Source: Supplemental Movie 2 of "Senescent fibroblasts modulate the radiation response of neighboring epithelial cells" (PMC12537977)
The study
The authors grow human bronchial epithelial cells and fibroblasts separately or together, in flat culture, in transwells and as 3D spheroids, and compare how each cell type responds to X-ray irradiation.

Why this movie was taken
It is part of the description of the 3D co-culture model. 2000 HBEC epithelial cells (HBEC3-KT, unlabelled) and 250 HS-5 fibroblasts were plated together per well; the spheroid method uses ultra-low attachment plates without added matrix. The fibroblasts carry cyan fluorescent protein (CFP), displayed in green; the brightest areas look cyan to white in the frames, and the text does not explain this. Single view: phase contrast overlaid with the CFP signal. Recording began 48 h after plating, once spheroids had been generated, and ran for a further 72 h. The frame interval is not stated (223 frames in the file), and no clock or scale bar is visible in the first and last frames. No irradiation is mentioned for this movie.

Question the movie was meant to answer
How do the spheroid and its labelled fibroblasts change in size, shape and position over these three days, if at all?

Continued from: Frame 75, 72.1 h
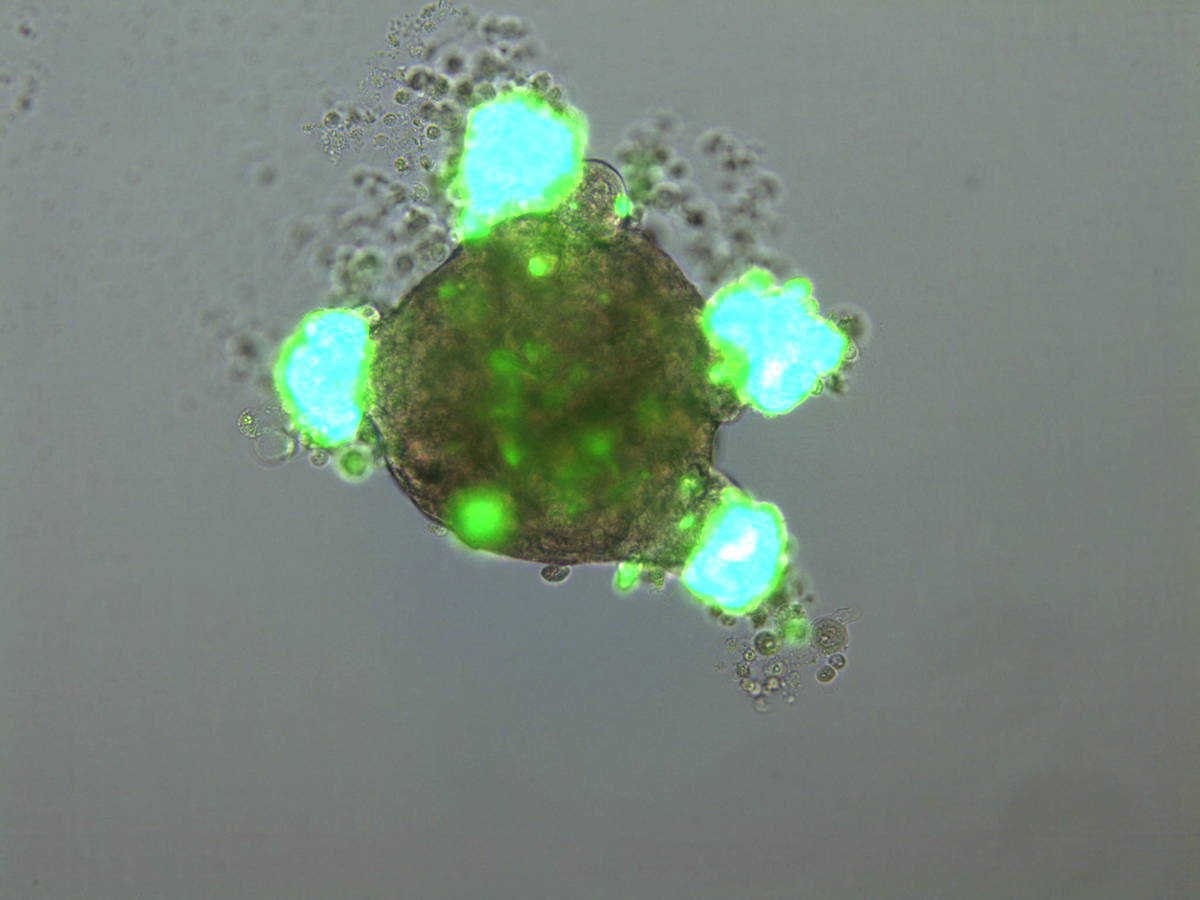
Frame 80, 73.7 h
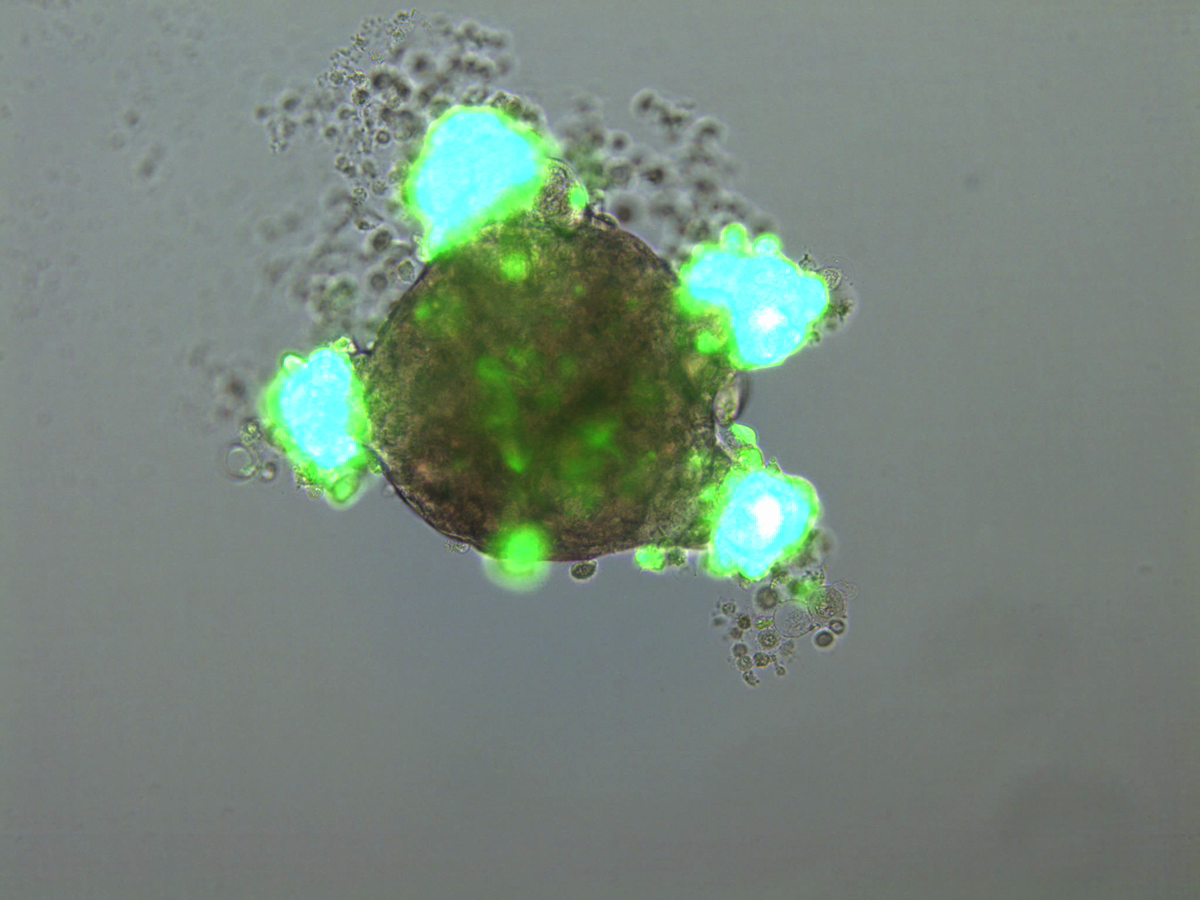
The spheroid has reversed: in 1.6 h the fibroblast clumps swung about ten degrees back around the core, undoing the turn of the previous two hours, and the deeper CFP-positive cells followed by a similar angle. This again shows them mechanically coupled to the epithelium. Rocking to and fro argues against steady, self-driven rotation and fits passive disturbance or shifting traction.

Along the gap, the concave epithelial edge gave way to a thin translucent rim by 73.1 h, which swelled into an oval bulge by 73.7 h. A rounding epithelial cell or fluid trapped under a thin cell layer could produce it. Meanwhile less of the dome beside the largest clump shows, probably because the turning clump covers part of it.

From about 73.1 h the lower clump of the gap pair sent small CFP-positive cells along the rim toward the bulge, possibly beginning another bridge. The oval clump took in a neighbouring CFP-positive cell, consistent with continued cohesion. The separate body over the core now protrudes past the rim, so its inward move did not establish stable entry. Core size barely changed.

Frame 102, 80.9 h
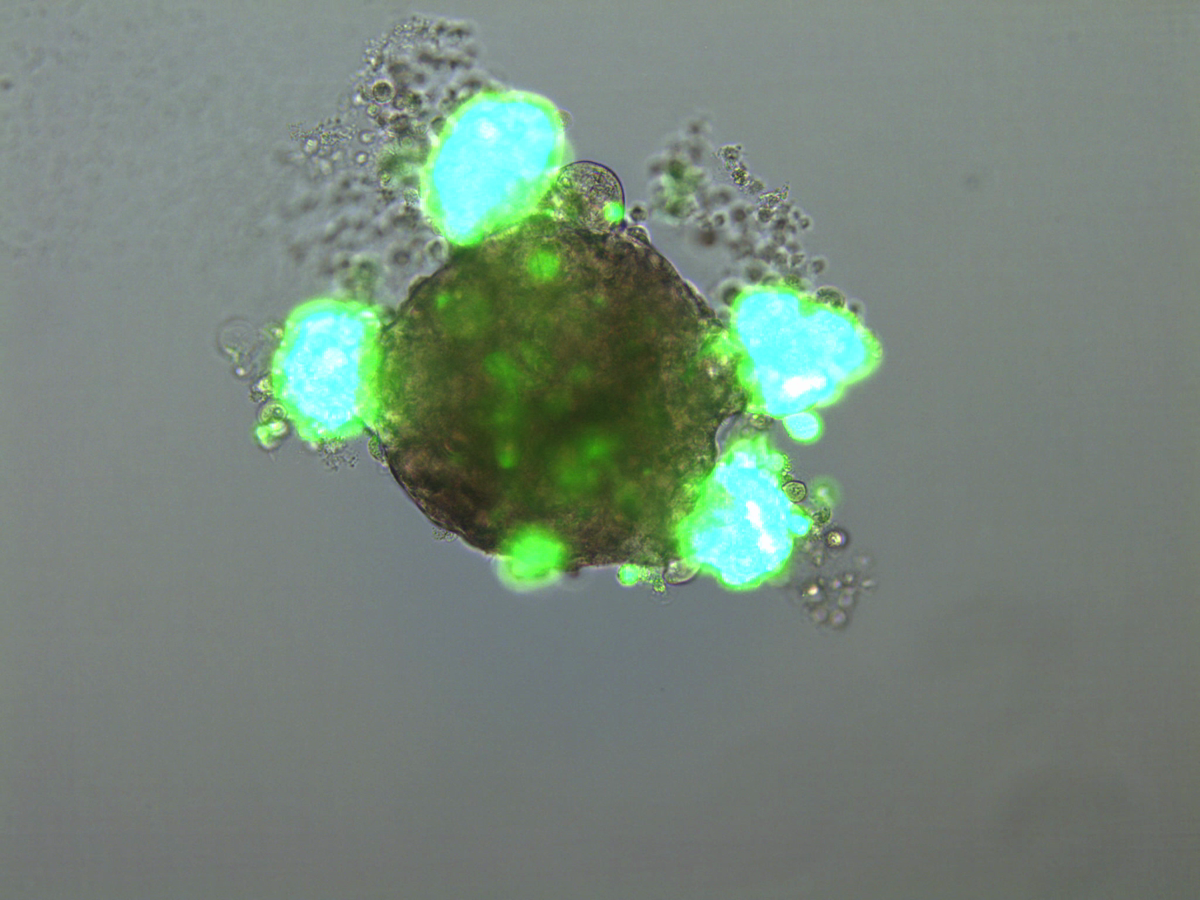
The two fibroblast clumps flanking the gap are closing in again, after a failed attempt to bridge it. The lower clump's small CFP-positive cells were mostly withdrawn by 77.3 h, so contraction and cohesion probably beat their hold on the rim. Later that clump spread along the epithelium while the upper one slid toward it, mainly after 79.6 h, and a rounded CFP-positive cell now protrudes into the remaining gap. The upper clump also moved outward onto a granular neck.

The largest clump shed a small CFP-positive knob at its base and took it back by 80.9 h, another reversible contact. Clumps are also enlarging without fusing: the largest covers about 8% more area than at 73.7 h and the isolated clump opposite the gap about 12% more. Proliferation is likely, though flattening or accumulating CFP could add.

The spheroid held nearly still until about 79 h, then swung back again. The clump opposite the gap and the upper clump moved about 15 degrees round the core, the other two only two or three, and the far-rim body none. Local crawling or sliding therefore adds to whole-body turning.

The gap's oval bulge collapsed by 77.3 h, while the dome beside the largest clump came back into full view, still packed with granular cells. Core size barely changed.

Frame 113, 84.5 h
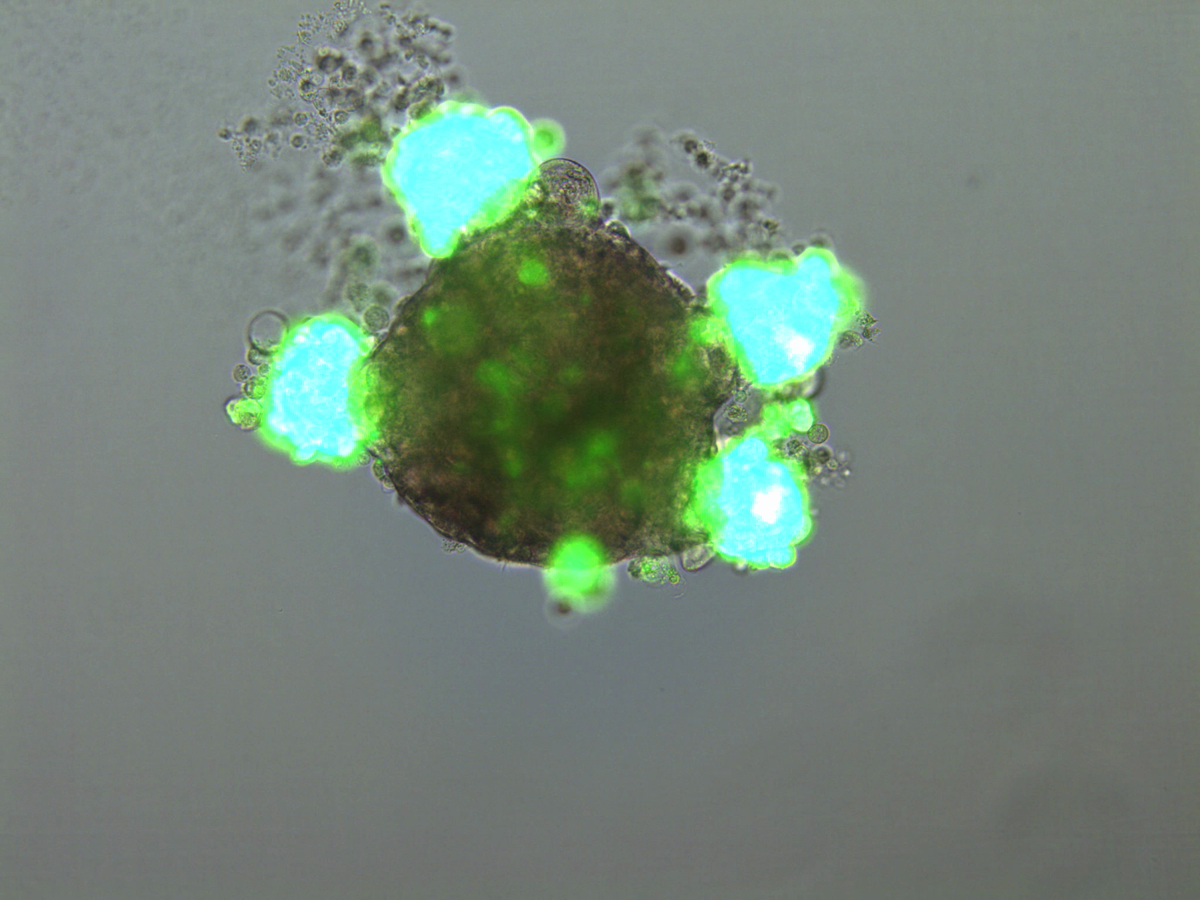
The fibroblasts flanking the gap are trying again to bridge it, this time from the lower clump. The upper clump took back its protruding rounded cell by about 82.5 h. From then the lower clump drew out a tapering tip, which reached or nearly reached its neighbour by 83.8 h. By 84.5 h it had become a short cluster of small CFP-positive cells bent outward, with a narrow gap remaining. Crawling probably extends the tip and cortical contraction rounds it up, so the contact again looks weak.

The largest clump changed from oval to angular, with a foot tapering along the epithelium and a CFP-positive knob persisting beside the dome since 81.6 h. Cohesion has therefore not fixed its shape, and adhesion to epithelium continues.

The clumps and deeper CFP-positive cells shifted round together by several degrees. The far-rim body, which lagged before, moved farther than its neighbours and now protrudes more, supporting local sliding or crawling on top of whole-body turning. The dome persisted and core size barely changed.

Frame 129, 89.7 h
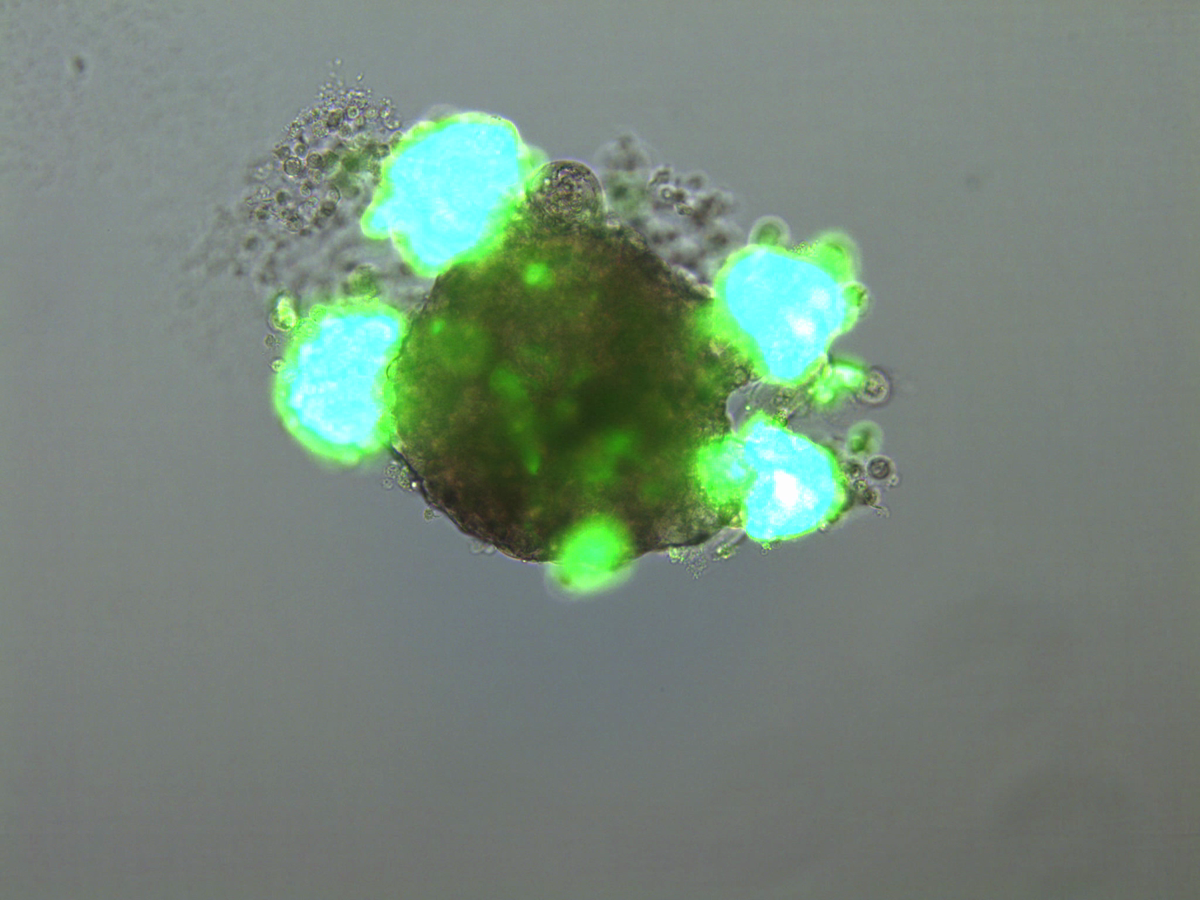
The latest bridge ended in transfer rather than retraction. By 85.5 h the small fibroblast cluster had left the lower clump and lay against its upper neighbour, where CFP-positive cells still hang at 89.7 h. Clumps can therefore exchange cells, perhaps because new contacts outlast a thin connection under tension. The lower clump pushed out another lobe around 87.1 h, withdrew it, and released at least one small CFP-positive cell outward around 88 h; retention is incomplete.

That clump also developed a dimmer base overlapping the epithelium from 86.1 h. Fibroblasts may be spreading there, although depth could dim them.

The largest clump reabsorbed its knob and rounded up again. It and the clump opposite the gap approached each other, one moving about eight degrees with the core's turn and the other about four against it, so local crawling or pulling probably contributes. The epithelial edge beside the latter kept its shape, giving no sign of local contraction. The far-rim body shifted back over the core's edge, and the dome persisted.

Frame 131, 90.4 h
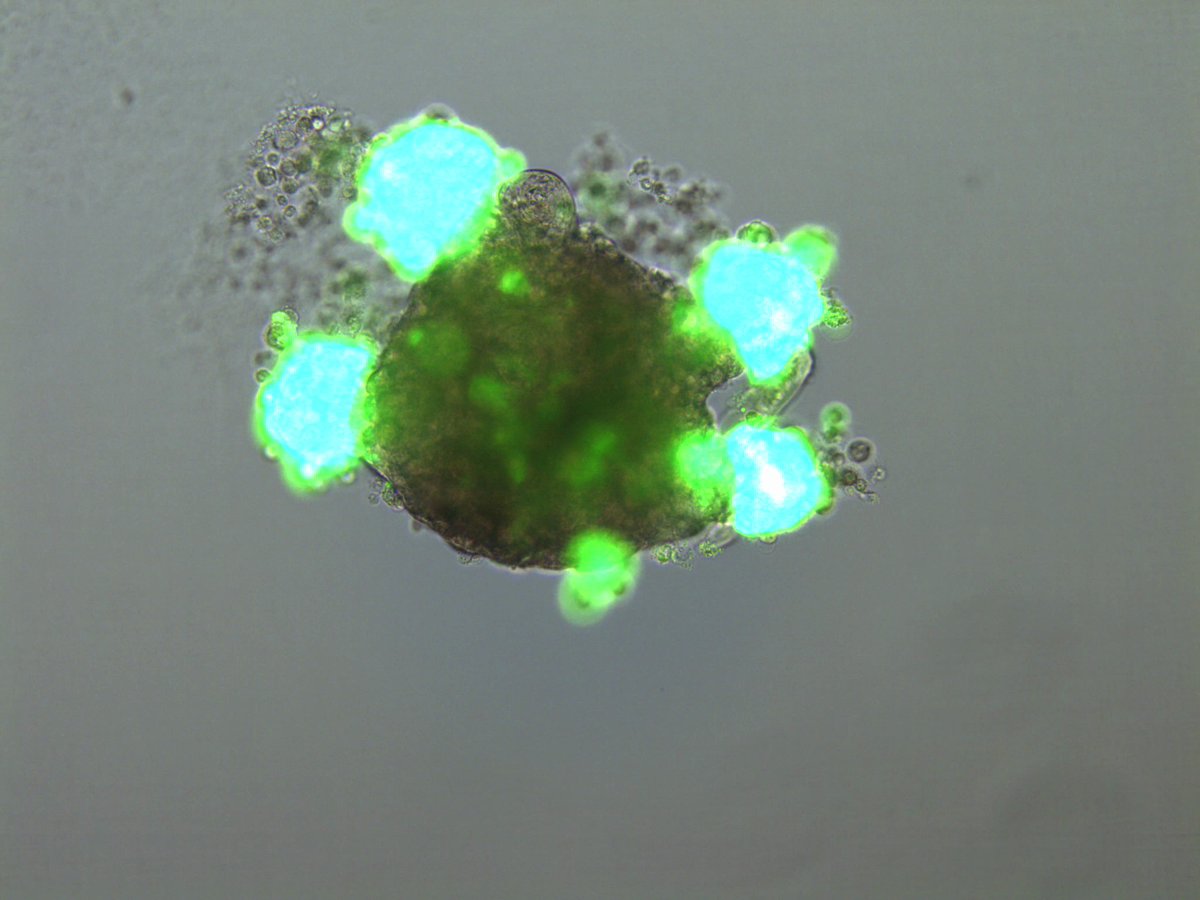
The fibroblasts transferred to the upper clump of the gap pair are being gathered in rather than shed. Their hanging cluster was drawn against the clump by 90.0 h, and by 90.4 h a thin, curved band with weak CFP arches from there toward the lower clump, enclosing the gap's clear space. Flattened fibroblasts, or an epithelial sheet they pulled out, could form it; the low label favours mixed or mainly unlabelled tissue.

The lower clump's base has become a distinct, rounder CFP-positive lobe over the epithelium. This weakens my reading of spreading and suggests rounding by fibroblast cohesion. The far-rim body instead elongated outward into two lobes.

The rim clumps and deeper CFP-positive cells turned together by a few degrees, consistent with mechanical coupling. The dome beside the largest clump keeps a smooth, rounded boundary over granular cells, as a small cohesive epithelial mass would. A rounded CFP-positive cell now bulges from the clump beside it. Core size barely changed.

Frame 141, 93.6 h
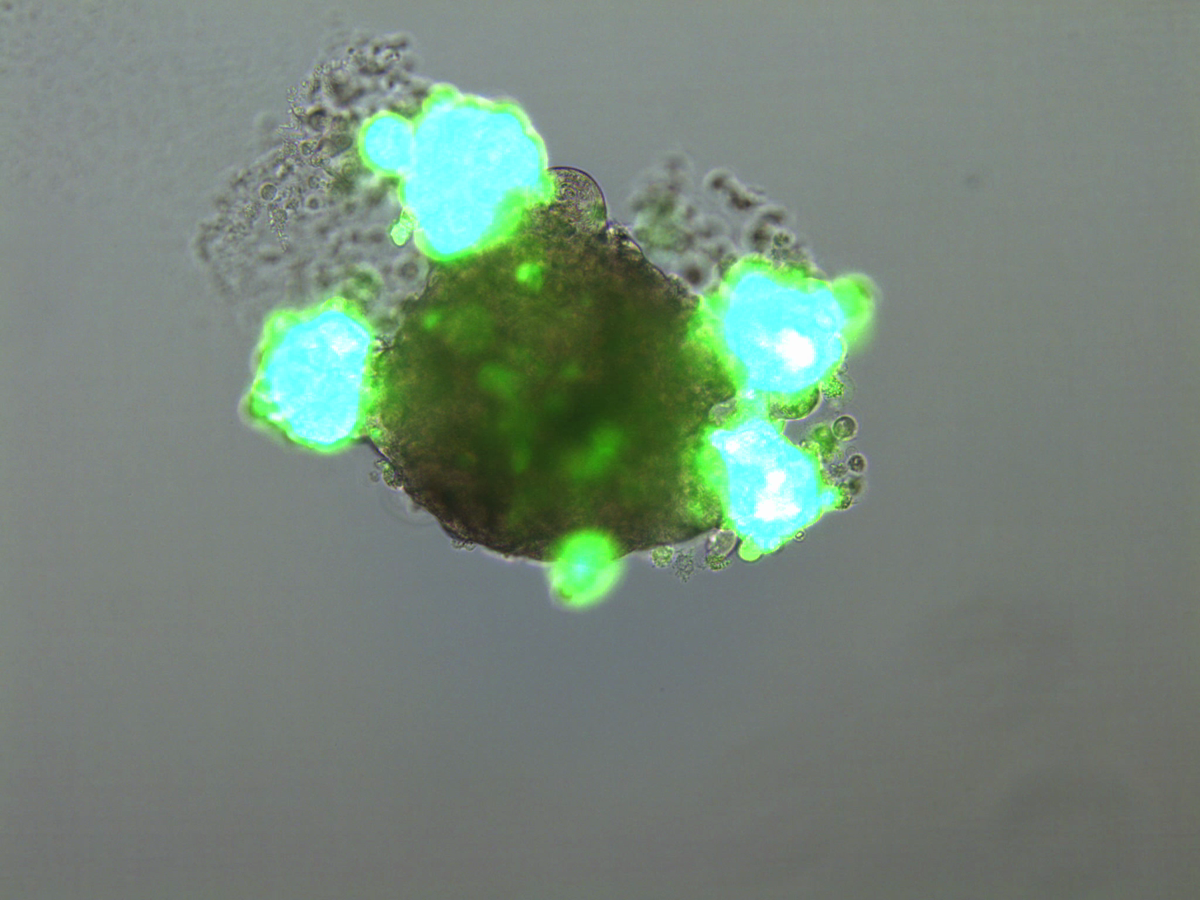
The fibroblasts flanking the gap have now joined directly, with a broader link than earlier bridges. The arched band stayed anchored by fine strands until about 91.3 h, then folded inward as the space narrowed. A CFP-positive protrusion rose from the lower clump by 92.6 h, met the upper one around 93.0 h, and by 93.6 h connected both. Cell-cell adhesion probably sealed the contact, and the band may have held or drawn the clumps together. Turning also helped: the other clumps and the deeper CFP-positive cells moved round by several degrees while the lower clump lagged, so its neighbour closed on it.

The lower clump's basal lobe lost its separate outline by 92.0 h, probably through fusion. The largest clump did the opposite, extruding a rounded fibroblast lobe from about 92.6 h and leaving a small CFP-positive body beside its base. The two-lobed far-rim body rounded up by 92.0 h, so its elongation was transient. The dome persisted and core size barely changed.

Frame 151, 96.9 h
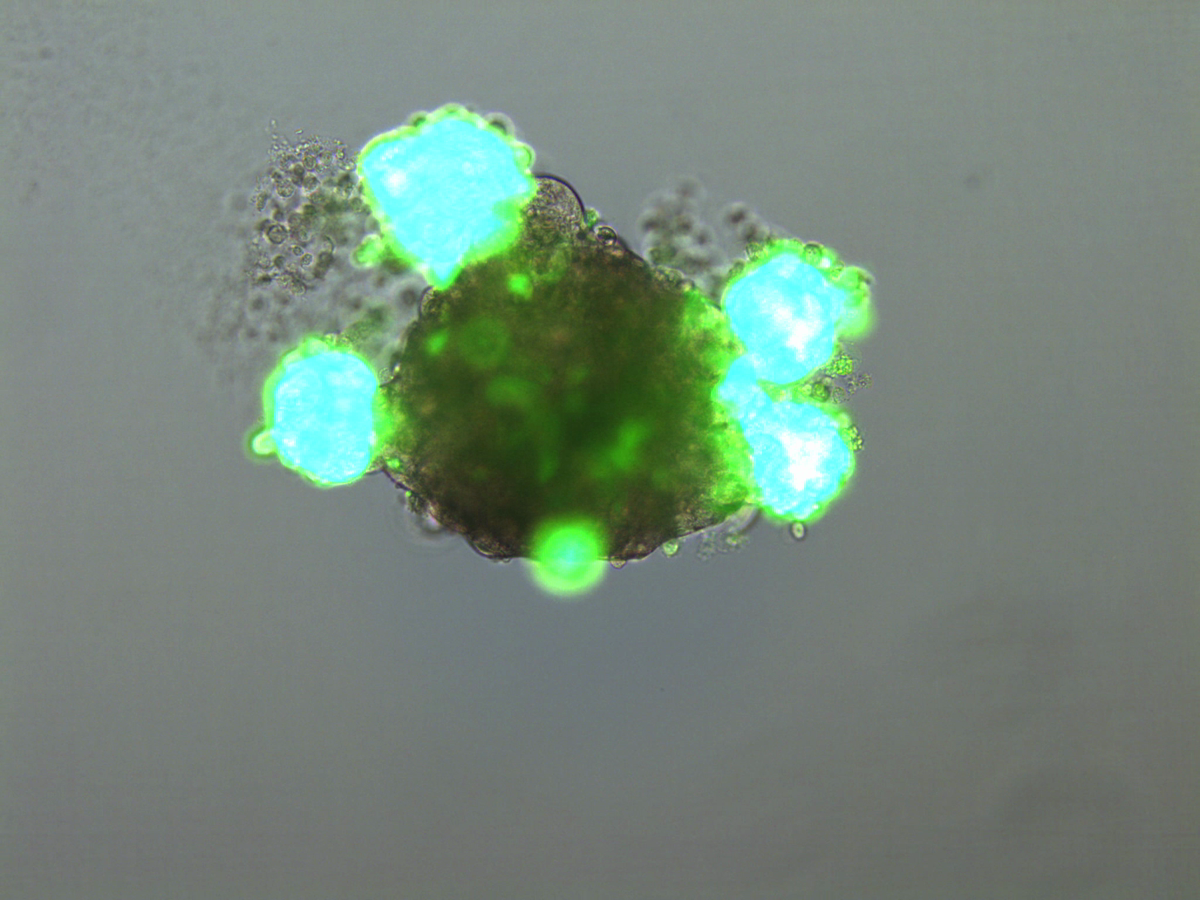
The fibroblasts flanking the gap are consolidating their link, which has outlasted the earlier ones. It stayed thin until about 95.2 h, then by 96.2 h had become a thick CFP-positive neck on the side facing the epithelium. Cells probably moved in from one or both clumps, and cohesion along the epithelial surface may protect it from the tension that broke free-standing bridges. The clumps still keep separate outlines, so fusion is incomplete.

The largest clump stretched its rounded lobe outward around 94.3 h, drew it in at 94.6 h, pushed a blunter lobe out again at 94.9 h, and absorbed that by about 96 h. Protrusion and retraction thus alternate, with retention winning over shedding.

The far-rim body spread along the epithelium at 94.3–94.6 h, then pulled in toward one end and rounded up by 96.2 h, as in a crawling step. This displaced it against the spheroid's turning, supporting independent movement.

Mainly after 96.2 h, the deeper CFP-positive cells and clumps turned together by several degrees. The dome persisted and core size barely changed, but the core has darkened steadily: it now passes about 43% of the surrounding light, against about 64% at 51 h. Denser or thicker tissue, or accumulating dead cells, could explain this.

